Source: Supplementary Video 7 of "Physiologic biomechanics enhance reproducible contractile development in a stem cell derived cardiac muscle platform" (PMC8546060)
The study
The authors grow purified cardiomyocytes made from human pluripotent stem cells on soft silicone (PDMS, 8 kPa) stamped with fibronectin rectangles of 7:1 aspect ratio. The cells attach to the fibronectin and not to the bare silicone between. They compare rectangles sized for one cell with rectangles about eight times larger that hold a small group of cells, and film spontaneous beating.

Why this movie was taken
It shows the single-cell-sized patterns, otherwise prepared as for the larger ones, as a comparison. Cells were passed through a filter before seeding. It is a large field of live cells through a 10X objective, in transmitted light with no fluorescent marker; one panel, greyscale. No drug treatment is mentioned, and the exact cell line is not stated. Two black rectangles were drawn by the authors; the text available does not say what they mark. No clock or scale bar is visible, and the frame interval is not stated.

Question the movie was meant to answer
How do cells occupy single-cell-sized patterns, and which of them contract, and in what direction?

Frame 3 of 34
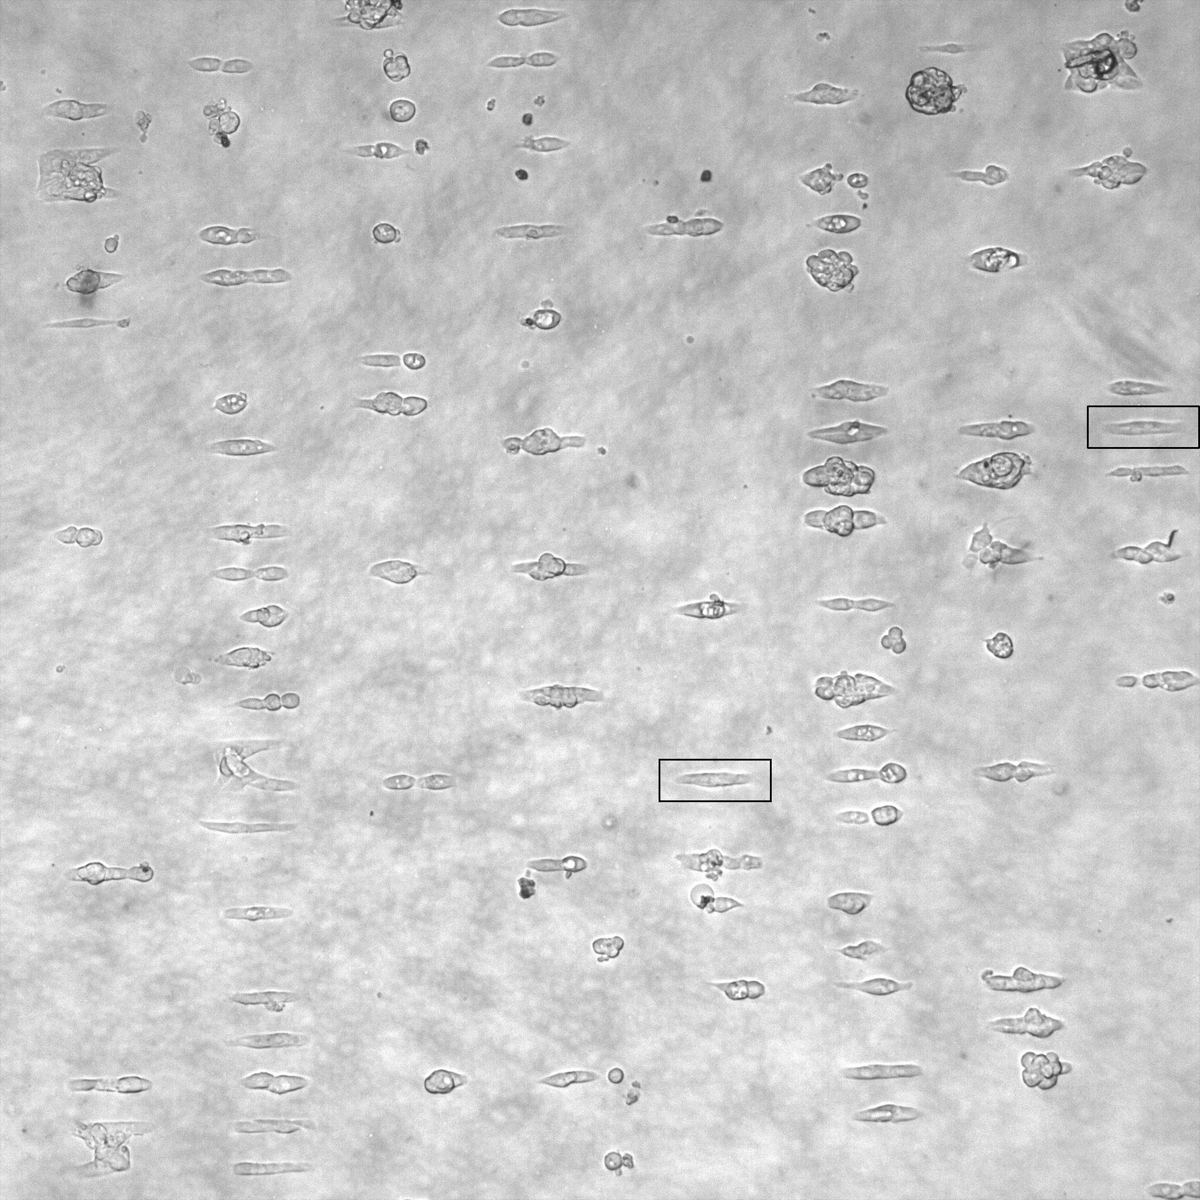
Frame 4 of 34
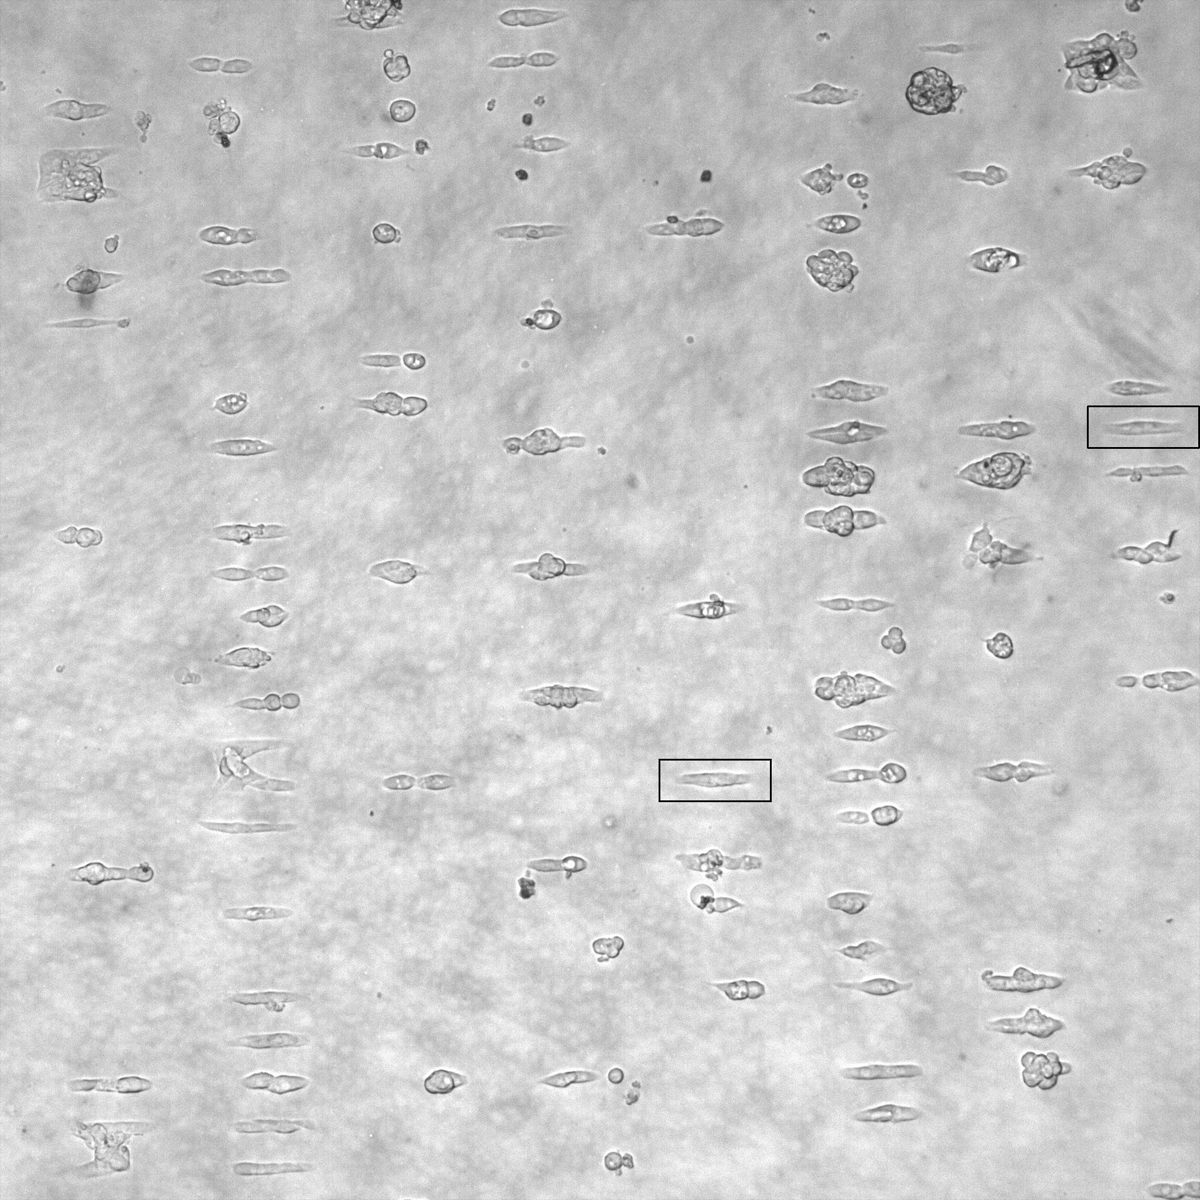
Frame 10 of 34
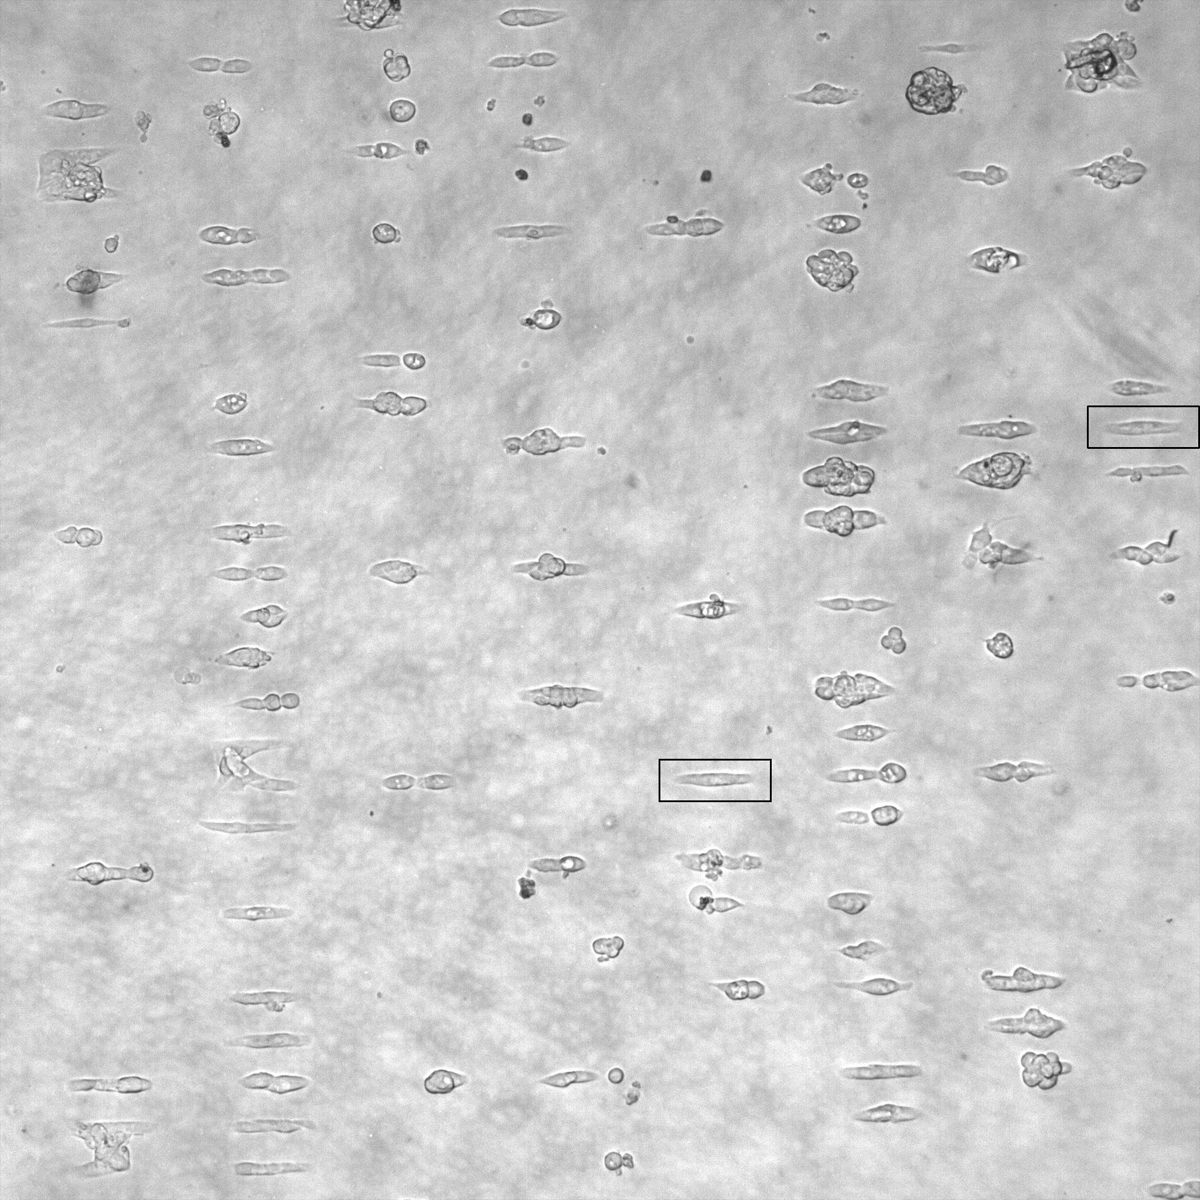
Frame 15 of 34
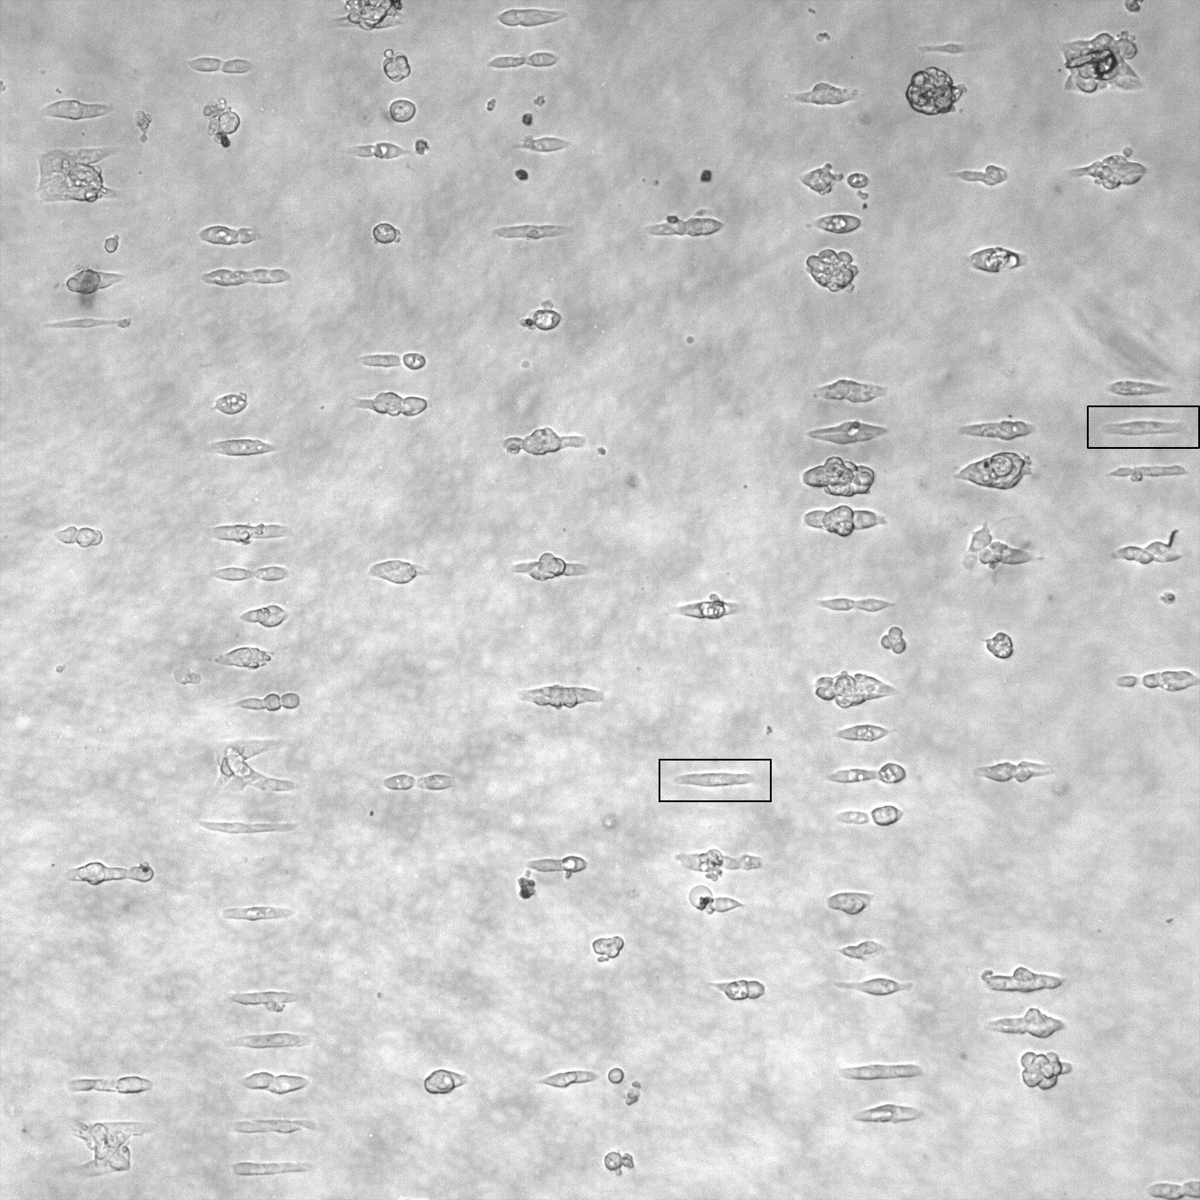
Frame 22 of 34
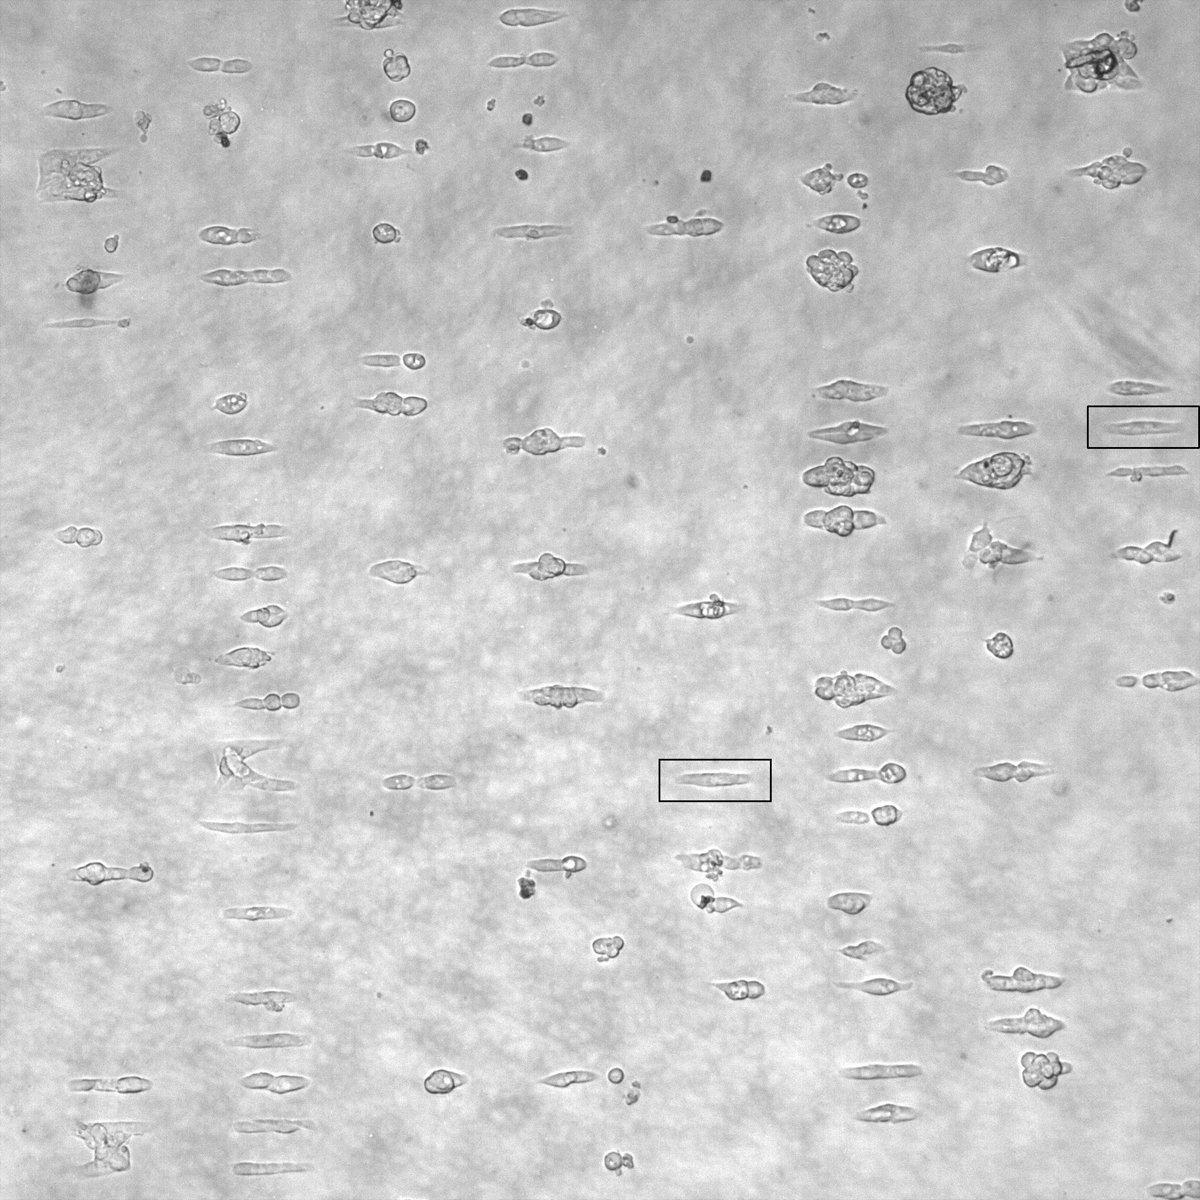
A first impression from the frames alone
The cell's middle widens more than its end-to-end shortening explains. Seen and measured in the notes: in both beats (frames 3-6 and 19-22) the tips draw in by about 2% of length while the middle widens by about 5%. Established geometry: uniform shortening by 2% at constant volume should widen a cell by about 1% if width and height grow together, or about 2% if height stays fixed. My earlier explanation, volume conservation, therefore does not account for the size of the bulge. Inference: shortening may be concentrated mid-cell while stiffer or poorly striated tip regions are dragged along or stretched, or the free upper surface may flatten. If so, tip-to-tip shortening underestimates what the central sarcomeres do. The cell is only a few pixels wide, so a defocused edge halo could exaggerate the widening.

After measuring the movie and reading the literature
Beating heart cell bulges only in its middle
In both filmed beats this one patterned heart muscle cell shortens by about 3-5% and its middle widens by 5-8% while its ends do not widen; its outline area changes by under 2%, so a simple shift of cell contents toward the middle can account for the bulge without extra-strong contraction there.

What cannot be tested comes first: height, nucleus and sarcomeres are invisible here, so every cause below is inferred.

The bulge is real in 2 of 2 beats of one cell. The middle widens from 13.11±0.03 px to 14.15 and 14.18 px, about 8%. Other outlines give 4.5-7.9% depending on smoothing. Synthetic stretches are read back correctly and a 1.5 px blur adds only 2.4%, though edge contrast falls about 12%, so optics may contribute.

The argument built on it fails. It compared a local width with a whole-cell average. Length falls about 3-5%, although tips are faint, so 2% was probably low. After correcting for the tapered tips sliding inward, the ends change by 0 to 0.1 px while the middle gains 0.9 px. Outline area changes by -1.7 to +0.7%. A cell that shortens 4% at constant outline area must widen about 4% on average; if its ends cannot widen, its middle must exceed that. Near-constant volume with little change in mean height is enough.

Shortening concentrated mid-cell is not favoured. Interior patches from about x = 691 to 734 move together, within about 0.6 px, while the right end moves -1.1 px and its tip about -2.4 px. These are refractive features, and an earlier tracker that included edge lines disagreed in part, so this is not decisive.

Comparison cells are mixed. Of 7 other beating patterns, 5 gain width mid-pattern while the right end falls at fixed columns; they are lumpy and possibly multicellular, and were not corrected for sliding. One of them, followed over 3 beats, gains 5.4-7.2% mid-width with 2.0-3.6% shortening and slightly falling area; another gave unstable lengths. The second boxed cell, the best single-cell match, speaks against a general central bulge: it widens about 4% nearly evenly, with about 4.5% shortening, though its length is noisy. The Video 3 bundle shortens about 5% and widens 2.5-3.6% in all thirds; no other movie was measured.

The source paper measures long-axis shortening; no width change appears in the passages and figures viewed. It notes that shortening is not linear near tapered ends. Constant-volume widening of a contracting cardiomyocyte is already published (PMC3136939), as is nuclear widening (PMC12611788). What is left as new is small: where one tapered, adherent cell puts its displaced volume.

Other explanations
(a) Shortening concentrated mid-cell with passive ends (first reader): about 8%. Against: patches bracketing the middle do not converge and the right end compresses. Not excluded, because patches are refractive features a few pixels wide, and the trackers disagree in part: a check, which included edge lines, gave negative shifts at 690-714. The needed test, sarcomere imaging, cannot be run here. (b) Optical exaggeration from thickening or defocus as main cause: about 15%. For: contrast loss, and the result falls from 8% to 4.5% with heavier smoothing. Against: blur test at most 2.4%, ends unaffected. A true thickening-optics simulation was not run. (c) Nucleus or perinuclear region squeezed sideways as a separate cause: about 7%; may coexist. (d) Drift, splices, repeats: excluded (recurs in both beats and returns to baseline).

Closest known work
Nearest: PMC3136939 (opened, passages): isolated cardiomyocyte widens as it shortens, fitted by constant volume with unequal width and thickness change. Same: the explanation. Differs: one width for a cylinder-like cell; here width is mapped along an adherent, patterned hPSC cell. PMC12611788 (opened): adult cardiomyocyte nuclei shorten 6.6% for 11.4% sarcomere compression and widen; nuclei, not outline. PMC13574337 (opened): uneven sarcomere shortening in patterned hPSC cardiomyocytes; axial only in passages read. PMC11208611 (opened): 7:1 single cells, traction force; no beat-width result in passages read. PMC3984432: search listing only. Left as new: only where along this one tapered adherent cell the extra width appears.

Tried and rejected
Strip tracking including edge lines: inconsistent with the interior trackers. Fixed-threshold tips at level 205: rest SD mostly 4-5 px. Dark-line width outside the thick middle: jumps. First box2 crop misplaced, corrected later. Single-row length traces of c850 and box2 too noisy. One two-frame outline clipped the faint left tip. A check returned no output; rerun as a check. Watershed of c850_390 unstable. Video 3 columns that caught internal lines: medians over accepted columns used. My first draft miscounted the comparison patterns as six and read the right-end fall as narrowing; both are corrected.

